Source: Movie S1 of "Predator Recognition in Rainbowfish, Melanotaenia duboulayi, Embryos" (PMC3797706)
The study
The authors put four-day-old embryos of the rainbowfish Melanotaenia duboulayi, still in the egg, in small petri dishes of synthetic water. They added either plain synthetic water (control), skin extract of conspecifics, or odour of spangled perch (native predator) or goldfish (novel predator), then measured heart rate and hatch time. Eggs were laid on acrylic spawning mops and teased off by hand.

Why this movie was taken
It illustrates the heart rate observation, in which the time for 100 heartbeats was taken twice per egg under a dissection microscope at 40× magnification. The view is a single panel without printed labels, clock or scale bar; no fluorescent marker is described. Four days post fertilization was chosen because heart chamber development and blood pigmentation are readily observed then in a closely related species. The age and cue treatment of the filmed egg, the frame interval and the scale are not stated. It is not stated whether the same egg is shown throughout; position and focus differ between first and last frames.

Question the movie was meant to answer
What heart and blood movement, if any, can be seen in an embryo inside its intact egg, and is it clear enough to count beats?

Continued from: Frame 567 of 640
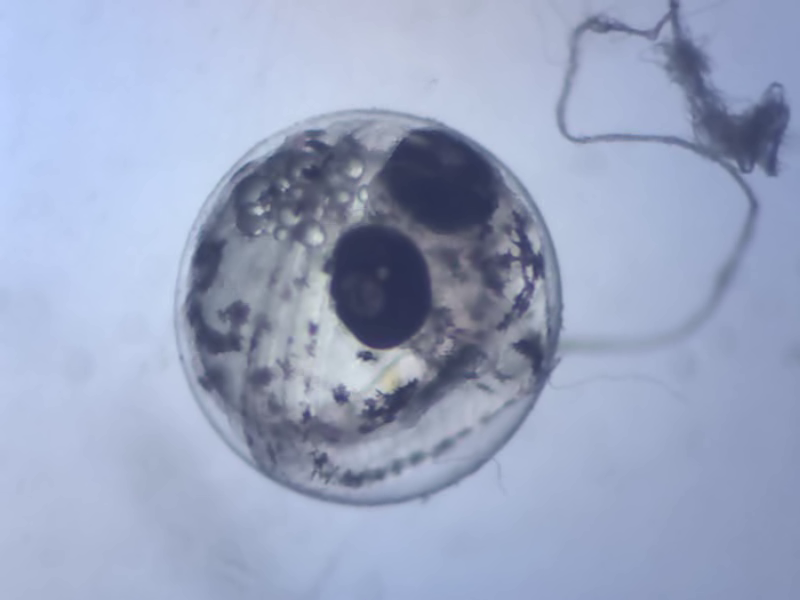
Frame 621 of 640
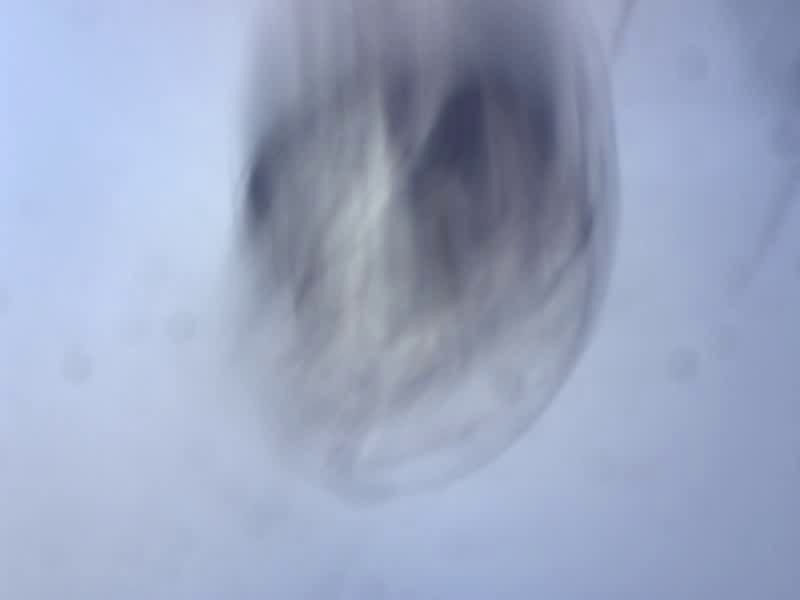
The embryo keeps resting, and its heart keeps beating, up to about frame 617: the tissue between the droplets and the eyes pulses about six more times at the same spacing, and blood still moves over the yolk. The eyes, oil droplets, branched melanophores and yellowish patch hold their places. By the current frame the whole egg is being swept along, with the embryo, chorion and filament all displaced or smeared lengthwise.

This is most likely the dish or egg being moved by hand. A tail flick would bend the body inside a fairly still envelope, as the small twitch near frame 91 did, and even a strong one would be unlikely to carry the whole egg this far this fast. The egg's stretched outline is motion smear and does not show the chorion deforming or the embryo hatching.

Any response to the jolt cannot be judged in this blur. In other fish embryos, disturbance can trigger a startle movement or a brief change in heart rate.

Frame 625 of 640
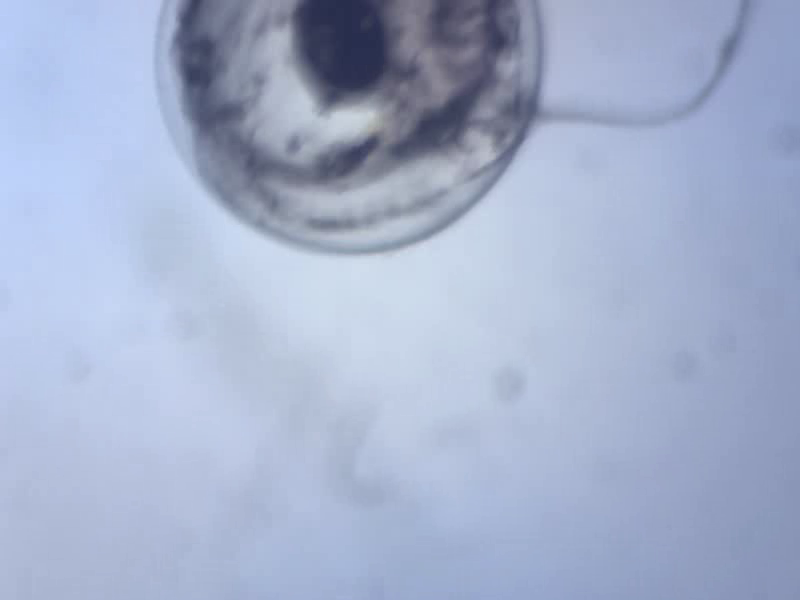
The embryo has come through the jolt in its usual curled posture, still enclosed by an intact, round chorion. The smear shrinks by frame 623, and by frame 624 the egg has stopped, partly out of view, and stays put in the current frame. The nearer eye, the yellowish patch below it, the dark pigmented band and the dotted row along the chorion keep the same order, so this is probably the same egg, moved as a unit. The round outline confirms that the stretched shape was only motion smear.

The chorion and the fluid beneath it probably spread and cushion such handling forces, as in other fish eggs. No tail flick or change of posture follows, although a startle during the blur would have been missed.

The oil droplets and the beating tissue beside them lie outside the view, so whether the jolt altered heart rate cannot be judged. The visible yolk is shown too briefly to follow blood.

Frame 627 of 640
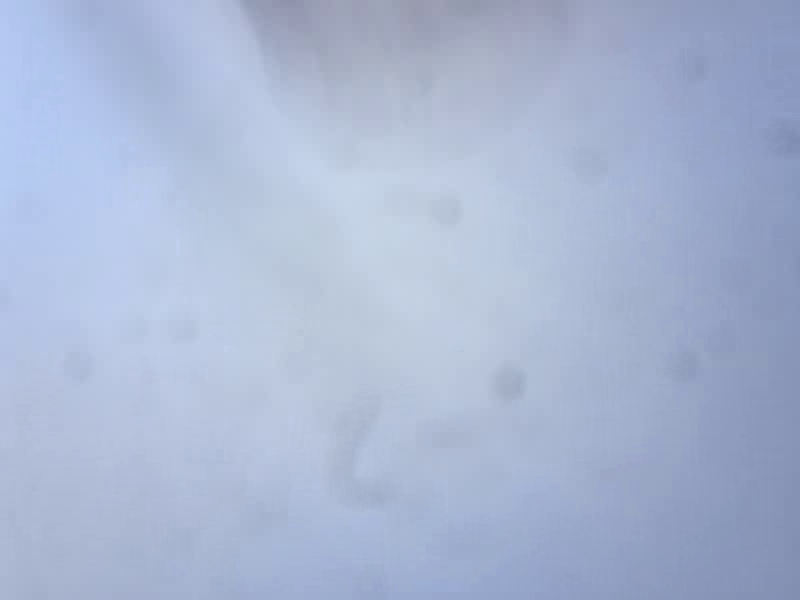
The egg has been moved again within two frames, and the embryo is now almost wholly out of view: only a faint, warm-grey smear remains at the edge where the egg had briefly stopped. A resting embryo cannot carry its whole envelope this far so quickly, so this is most likely the dish being slid by hand. A broad, blurred oblique shadow travels out with the egg. It was already lying beside the egg before the handling began, so it is probably something out of focus in or on the dish and not an instrument pushing the egg.

The loss of the chorion's outline reflects motion, and possibly focus, so it does not suggest rupture or hatching. No eye, pigment cell or yellowish patch can be recognised, so posture and any startle reaction are unknown. Repeated jolts like this could in principle alter heart rate, as disturbance does in some other fish embryos, but no heart or blood flow can be assessed here.

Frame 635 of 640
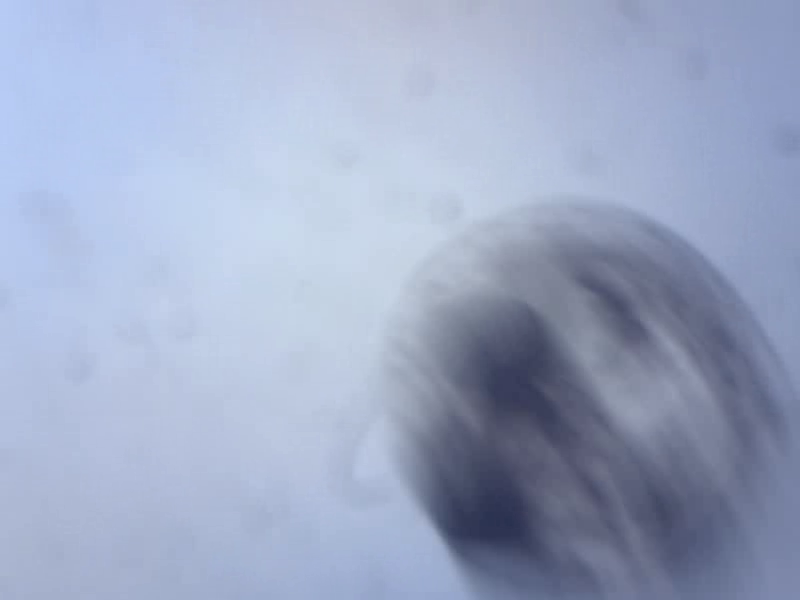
An embryo inside a rounded, apparently intact chorion sweeps into view, most likely because the dish is being slid by hand and not through any muscle activity of its own. The previous egg is gone by frame 628. An egg then enters from the opposite side by frame 631, travelling in much the same direction as the first one left, so this is probably a second embryo, although the first being brought back cannot be excluded. The shared direction supports movement of the whole dish.

The two darkest masses are probably melanin-rich eyes, or an eye and a densely pigmented patch, with paler tissue between darker bands beside them. This suggests an embryo at a similarly pigmented stage, but its melanophores are smeared into streaks, so neither individual identity nor age can be settled. The streaks are motion blur and not blood flow; no heart chamber or beat can be made out.

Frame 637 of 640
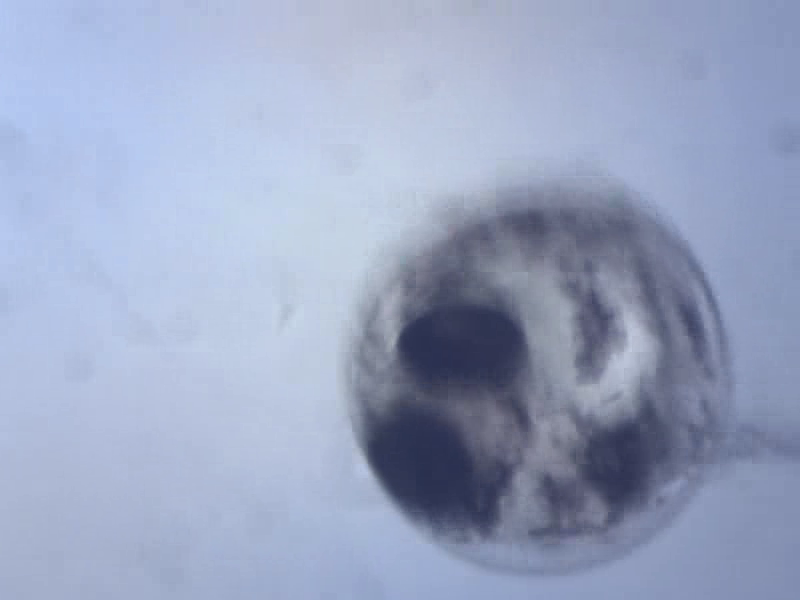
The embryo has come to rest inside a round, intact chorion by frame 636, and its anatomy is readable again. The upper dark mass has a smooth oval margin, as a melanin-rich eye should. The one beside it against the chorion is probably the other eye, which makes frame 635's alternative of a pigmented patch less likely. The warm-toned tissue between them would then be the head. The third dark area, farther from the eyes, has a ragged edge better suited to crowded melanophores.

A pale band passes the upper eye and an elongated pigment cluster lies in clear tissue beyond it, possibly folded trunk or fluid space around the body, though softness hides any muscle segments. An adhesive filament leaves the chorion away from the eyes. This arrangement still fits a second embryo, but a rotated view of the first cannot be excluded.

The stop is too brief to show a chamber filling or blood flowing, so no beat can be counted.

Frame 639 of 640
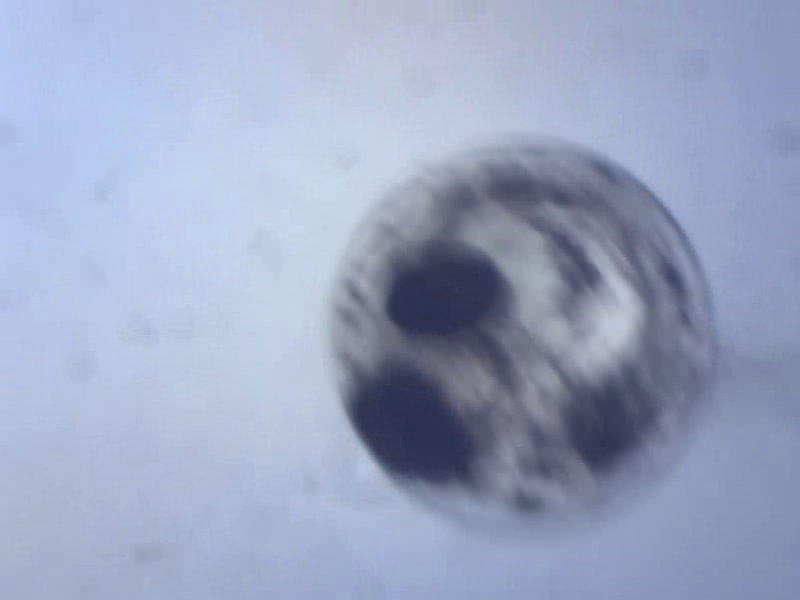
The embryo is being carried with its whole egg again, so the stop I reported at frame 637 was only a pause in the handling. Both probable eyes, the ragged third pigmented mass and the chorion shift the same general way, while melanophores and pale tissue smear into parallel oblique streaks. A shared streak direction indicates motion blur; blood would follow curved vessels.

The upper eye and the elongated pigment cluster move somewhat farther than the chorion and the third mass. The egg has probably rolled slightly, or the embryo has slid within its fluid, although blur makes this uncertain. I see no body bend that would signal a startle. The eyes keep their positions on either side of the warm-toned tissue, supporting its reading as head.

The heart should lie beneath that head, but no chamber is distinguishable. Unlike the first embryo, whose heart beat steadily for as long as it was held still, this one is never still long enough for a beat or blood flow to be seen, so nothing can be said about its heart rate.

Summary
A rainbowfish embryo lies curled inside its clear chorion, living on yolk whose oil droplets cluster beside the eyes. Its heart beats in the gap between those droplets and the two eyes, under the head and against the yolk, and blood moves in vessels over the yolk.

From frame 1 to about 617 the heart kept one even rhythm, about eight frames per beat and some 77 beats in all. The body rested except for one small twitch near frame 91, when trunk and tail jerked inside a still chorion; the heart did not pause. Melanophores stayed branched; their fading and return at frames 331–393 was refocusing, which showed that the lined band and the dotted tail row lie at different depths. A brief jog of the whole egg at frame 487 reversed by about 495 without visibly altering the beat.

From about frame 619 handling swept the egg along, and by frame 628 it was gone. A probably different, similarly pigmented embryo entered by frame 631, paused at 636–637 and was moving again at 639. Both chorions looked intact.

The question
Yes: the heartbeat of the first embryo is visible through the intact egg and clear enough to count. The pulse appears as a regular brightening and darkening of pale tissue between the droplets and the eyes. A neighbouring patch among the droplets pulses at the same rate but out of step, which may be a second chamber or a droplet nudged by the heart. The eyes, the yellowish patch and the surrounding water show no such rhythm. The pulse is small and easily missed unless neighbouring frames are compared.

Blood movement is visible but fainter. Shading travels in a constant direction along a thin line over the pale yolk and along the yolk rim toward the droplets, probably in veins returning to the heart. Single cells cannot be followed.

Two limits remain. The frame interval is unknown, so eight frames per beat cannot be turned into beats per minute. Only every second frame was examined, so a much faster beat could in principle mimic this spacing. The second egg was still too briefly to judge, and the cue treatment is unknown, so nothing here shows an effect of odour.

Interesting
First, the heart held its rhythm through a body twitch and a knock to the egg. Its muscle pacemaker may be little affected by such small events at this age, or the disturbances may have been too weak. I am confident about the steady rhythm but not its cause. Graded taps with heart rate scored before and after would test this, and would show how much handling could confound a cue experiment.

Second, blood over the yolk travels toward the droplets and heart, advancing about six hundredths of the egg's width per beat. I am confident of the direction if every second frame samples the flow fairly, less so of the speed and the vessel names. High-speed video or labelled blood cells would settle both.

Third, a compact yellowish patch kept its place beneath the nearer eye through the refocusing. It could be yellow pigment cells or bile in a gall bladder. I am sure it is a real structure but not which. Dissection or histology would separate these, and a lipid-reporter feed of the kind used in zebrafish larvae could label bile after hatching.

